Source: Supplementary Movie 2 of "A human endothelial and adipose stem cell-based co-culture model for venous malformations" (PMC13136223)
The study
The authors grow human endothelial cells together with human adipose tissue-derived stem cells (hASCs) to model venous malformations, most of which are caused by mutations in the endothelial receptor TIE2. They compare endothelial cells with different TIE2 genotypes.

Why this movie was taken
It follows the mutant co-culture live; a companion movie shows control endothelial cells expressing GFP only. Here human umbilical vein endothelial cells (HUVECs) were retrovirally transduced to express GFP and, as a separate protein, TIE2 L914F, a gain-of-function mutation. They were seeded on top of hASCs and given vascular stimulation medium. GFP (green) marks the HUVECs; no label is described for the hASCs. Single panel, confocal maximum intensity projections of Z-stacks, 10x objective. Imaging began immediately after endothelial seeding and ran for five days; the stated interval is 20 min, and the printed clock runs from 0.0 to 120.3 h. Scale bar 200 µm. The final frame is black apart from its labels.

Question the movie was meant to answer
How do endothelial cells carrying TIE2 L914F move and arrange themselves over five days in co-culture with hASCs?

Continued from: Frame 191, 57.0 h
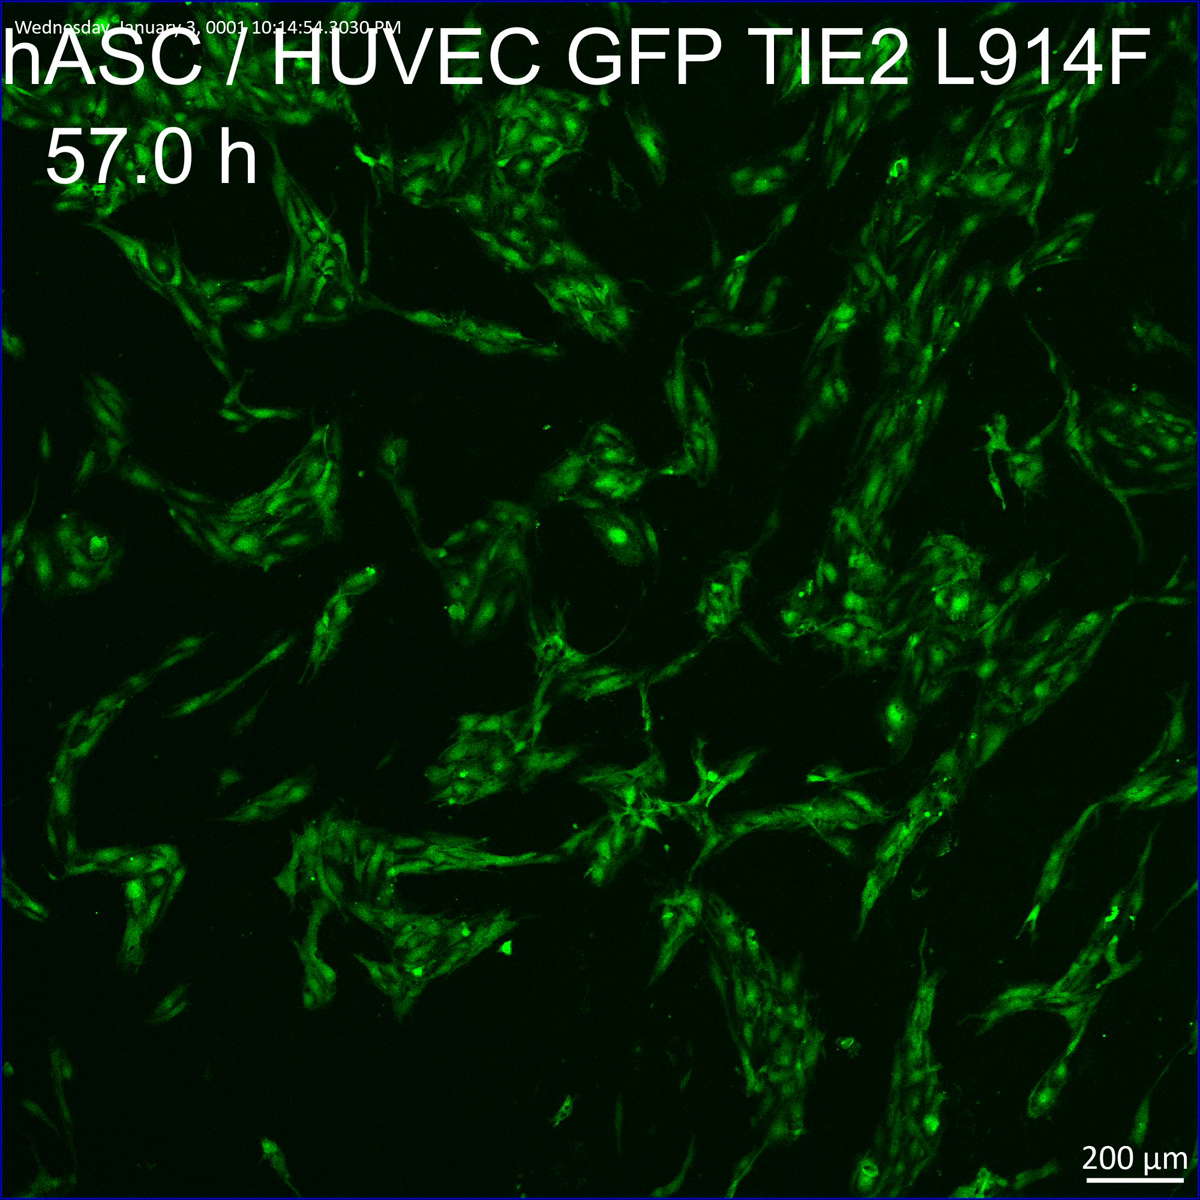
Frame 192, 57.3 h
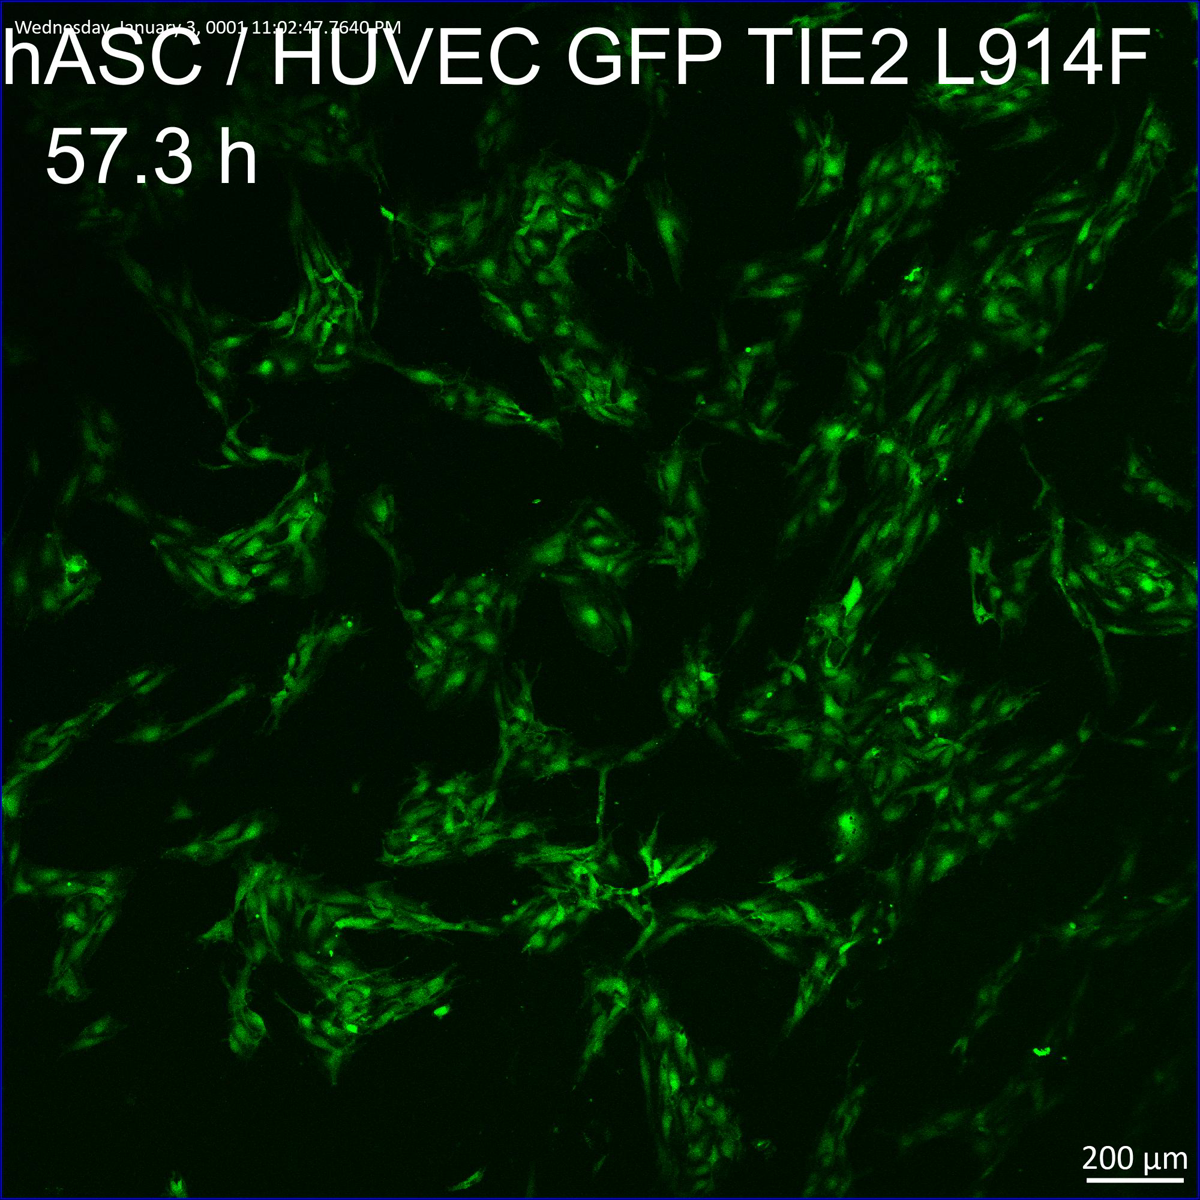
The HUVEC network has kept its organisation, and its apparent movement probably comes from the culture being handled. Bundles and gaps turn together by several degrees and shift by up to about 270 µm at the right, a rigid displacement that crawling or contracting cells could not produce. The small time stamp advances about 48 min rather than 20, so removal and replacement, perhaps for a medium change, would fit.

Relative to their neighbours, most cells stay put. The thin column above the star-shaped junction survives, so its cells still bridge the two clusters, and the descending bundle remains detached. The faint thread toward the persistent bright cell is no longer visible, as expected if a fragile tether retracted or broke, though focus could also hide it.

One cell in the dense stream becomes compact and very bright, probably by contracting, rounding or being stressed. Many cells look more sharply separated, possibly through mild retraction or refocusing. Dimming at the upper left and lower right is too uneven to count as cell loss, and none of this bears on L914F.

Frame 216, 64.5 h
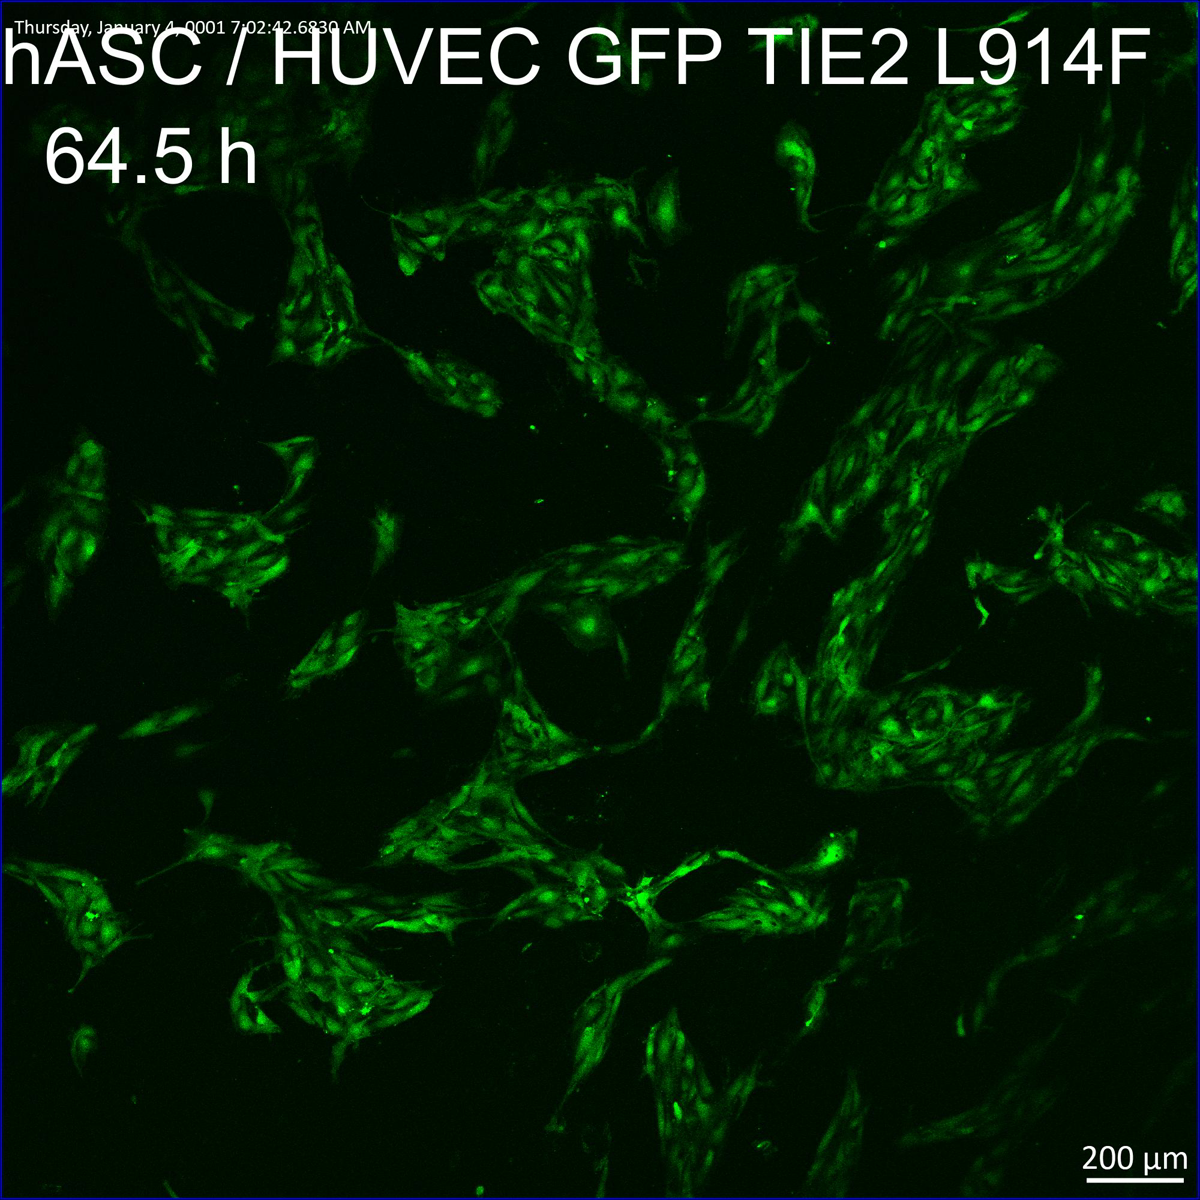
The HUVECs are pulling together into compact, smooth-edged bundles, clearing stray cells from the gaps and reversing the loosened look at 57.3 h. The right-hand streams tighten most, opening clefts between them. Junctional adhesion and actomyosin contraction probably drive this; fresh growth factors, if the medium was changed, could contribute. The very bright compact cell in the dense stream is no longer distinguishable by 58.5 h, so its change was transient.

Links are replaced as they fail. The descending bundle splits lengthwise, and around 60 h its left part meets the arm from the star's right branch, repairing half of the earlier break. The column above the star thins, breaks around 60 to 61 h and leaves specks, probably membrane or cell fragments. Meanwhile the star's cells extend an arm to the cluster on the right, enclosing a HUVEC-free loop. Cells below the old fan briefly join the arch over the persistent bright cell, then separate after 62.1 h, while the small cluster beside it stretches into a strand.

Multicellular bundles outlast thin bridges, favouring unequal load-sharing. In the GFP-only companion at this time, more than half of the HUVEC area is still single cells or small groups, compared with about an eighth here, so gathering has gone further in the denser mutant culture.

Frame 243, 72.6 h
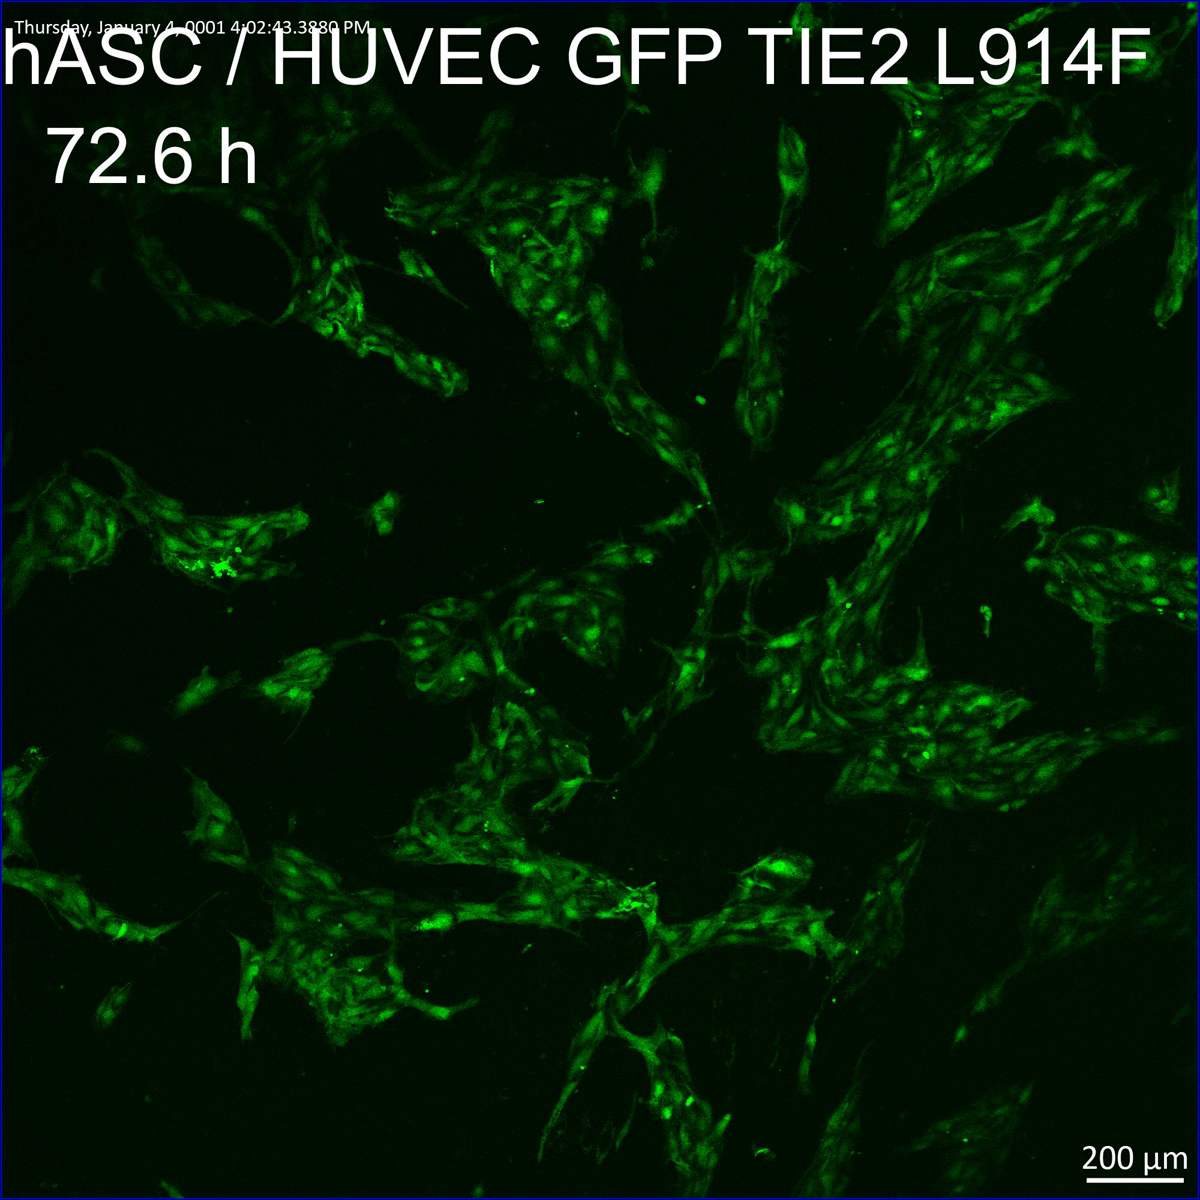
The HUVECs are rebuilding the network around thick bundles, replacing thin loops with broader junctions. The loop beside the star opens when its upper arm breaks by 66.0 h; cells along its lower side then thicken into a broad branch to the right-hand cluster. The arm joining the star to the left part of the descending bundle also thickens, and from about 69 to 72 h the separate right part sends cells up to it, so by 72.6 h the two form a fork. Cells probably migrate along existing contacts and strengthen their junctions there, so the new links share load better.

Elsewhere, the slender strand loses its firm link to the lower cluster around 70 h, leaving at most a thread, while its cells branch and reach the right-hand stream from 71.4 h. Clefts between the right-hand bundles narrow, partly reversing the earlier separation. The persistent bright cell is drawn into the arch cluster and is no longer distinguishable, which fits living, adhesive behaviour.

Bright fragments gather on one left-hand cluster from about 70 h, suggesting local blebbing or death.

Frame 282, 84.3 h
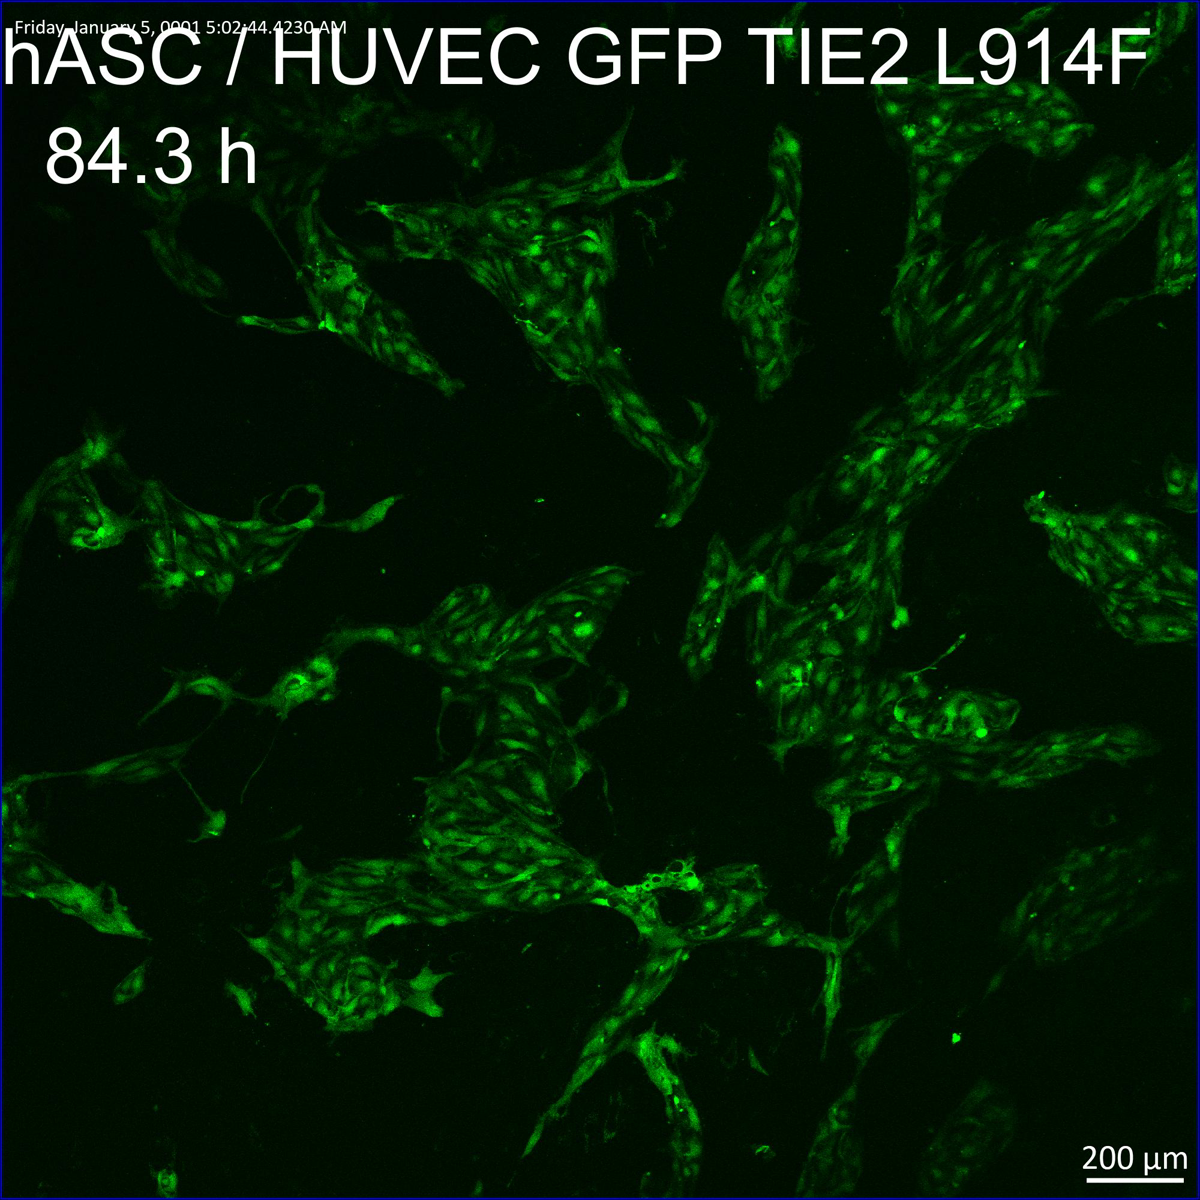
The HUVECs are merging bundles into broad, multicellular sheets and withdrawing weak strands. Cells below the arch fill in until the central clusters form one plaque, and the right-hand bundles widen together, largely closing the cleft between them. The number of resolvable cell bodies in view hardly changes, so gathering by crawling and junction formation, rather than net growth, probably makes the sheets, with contraction enlarging the HUVEC-free spaces.

The slender strand beside the right-hand stream loses its trailing tether by about 78 h and shortens, yet stays joined to the stream, so the multicellular contact outlasts the thread. At upper right, a separate cluster connects to the stream, bordering a deep bay.

At the star junction, cells stretch across from the right branch between 78 and 84 h, enclosing a small loop. Bright ring-like outlines there could be vacuoles, blebs or pores, and do not prove a lumen. The left-hand cluster loses its bright fragments but survives, so any death was local.

The GFP-only companion looks different at this age: small islands, single cells and slender branching cords. Its largest connected group is about 0.07 mm², against about 0.4 mm² here. Broad sheets thus go with the mutant culture, as TIE2-driven malformation would predict, though that culture was seeded more densely.

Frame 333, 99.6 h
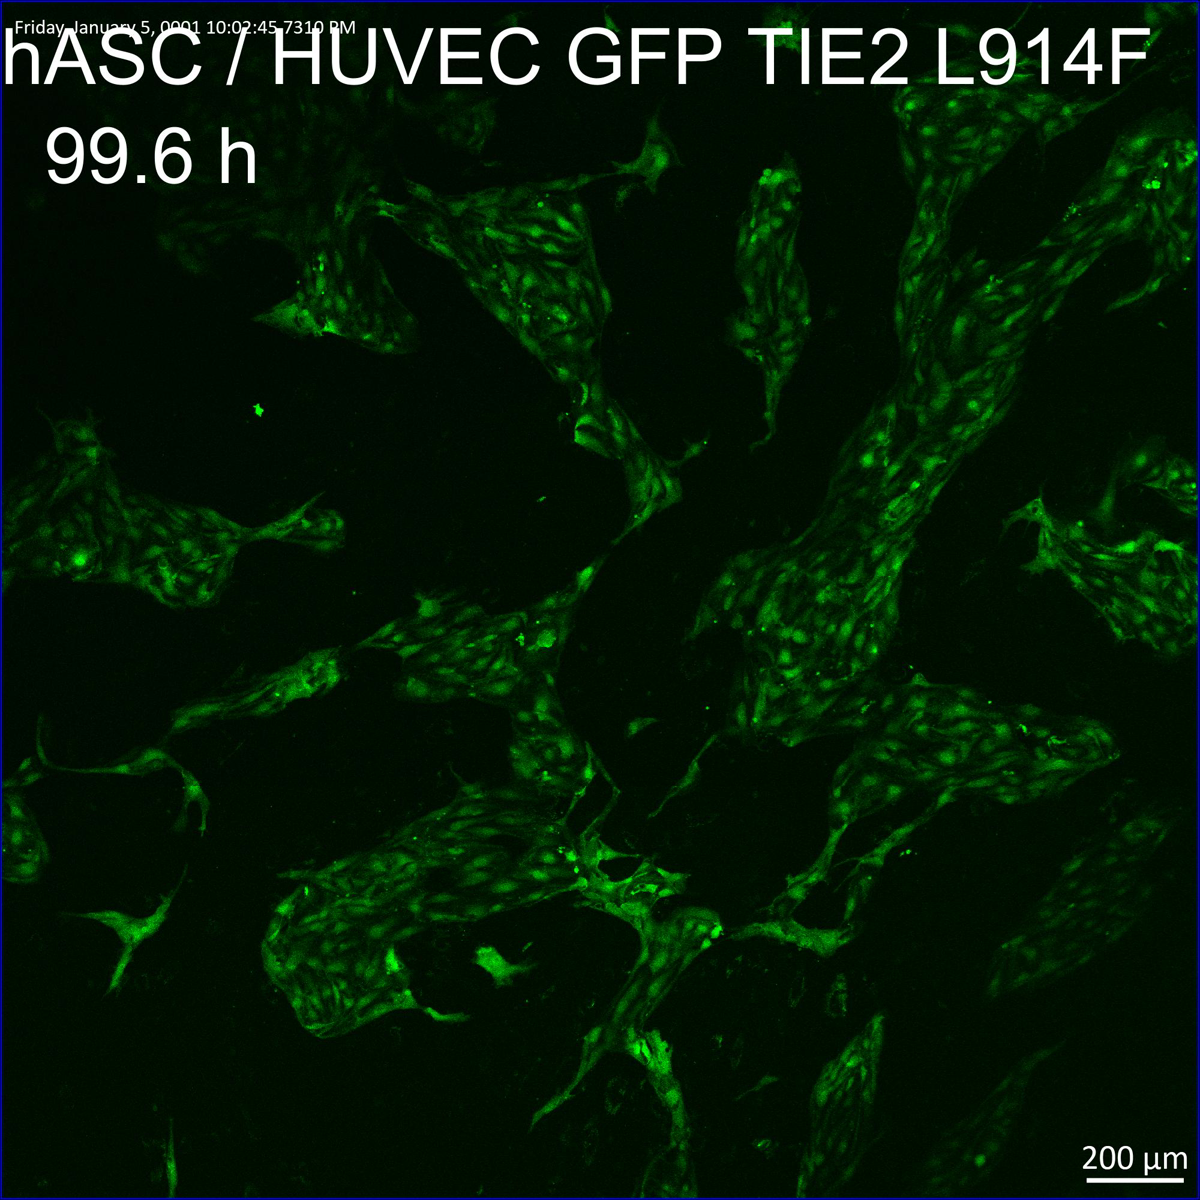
The HUVECs are dividing their broad sheets into compact lobes joined by narrow necks, while thickening links elsewhere. The central plaque I described at 84.3 h did not last: its waist narrows from about 165 to 75 µm by 88 h, refills to about 110 µm by 93 to 94 h, and then separates lower down. By 97 h a small knot of cells hangs between the upper and lower lobes, its direct contact with the lower one reduced to a dim seam, with thin strands alongside. Contraction toward each lobe, with too few junctions sharing load at the neck, would explain this; cells crawling apart could contribute.

New contacts compensate. The tail of the upper central cluster reaches the upper lobe by 99.6 h, and cells below the right-hand stream extend strands to the star junction's right branch. The stream absorbs its side strand and becomes smoother, about 290 µm across at its widest, while the left-hand cluster fills in.

The star's bright rings have gone by 87 h as cells compact there. Its loop later closes, but a second opening forms among the cells just above it, favouring short-lived pores over a stable lumen.

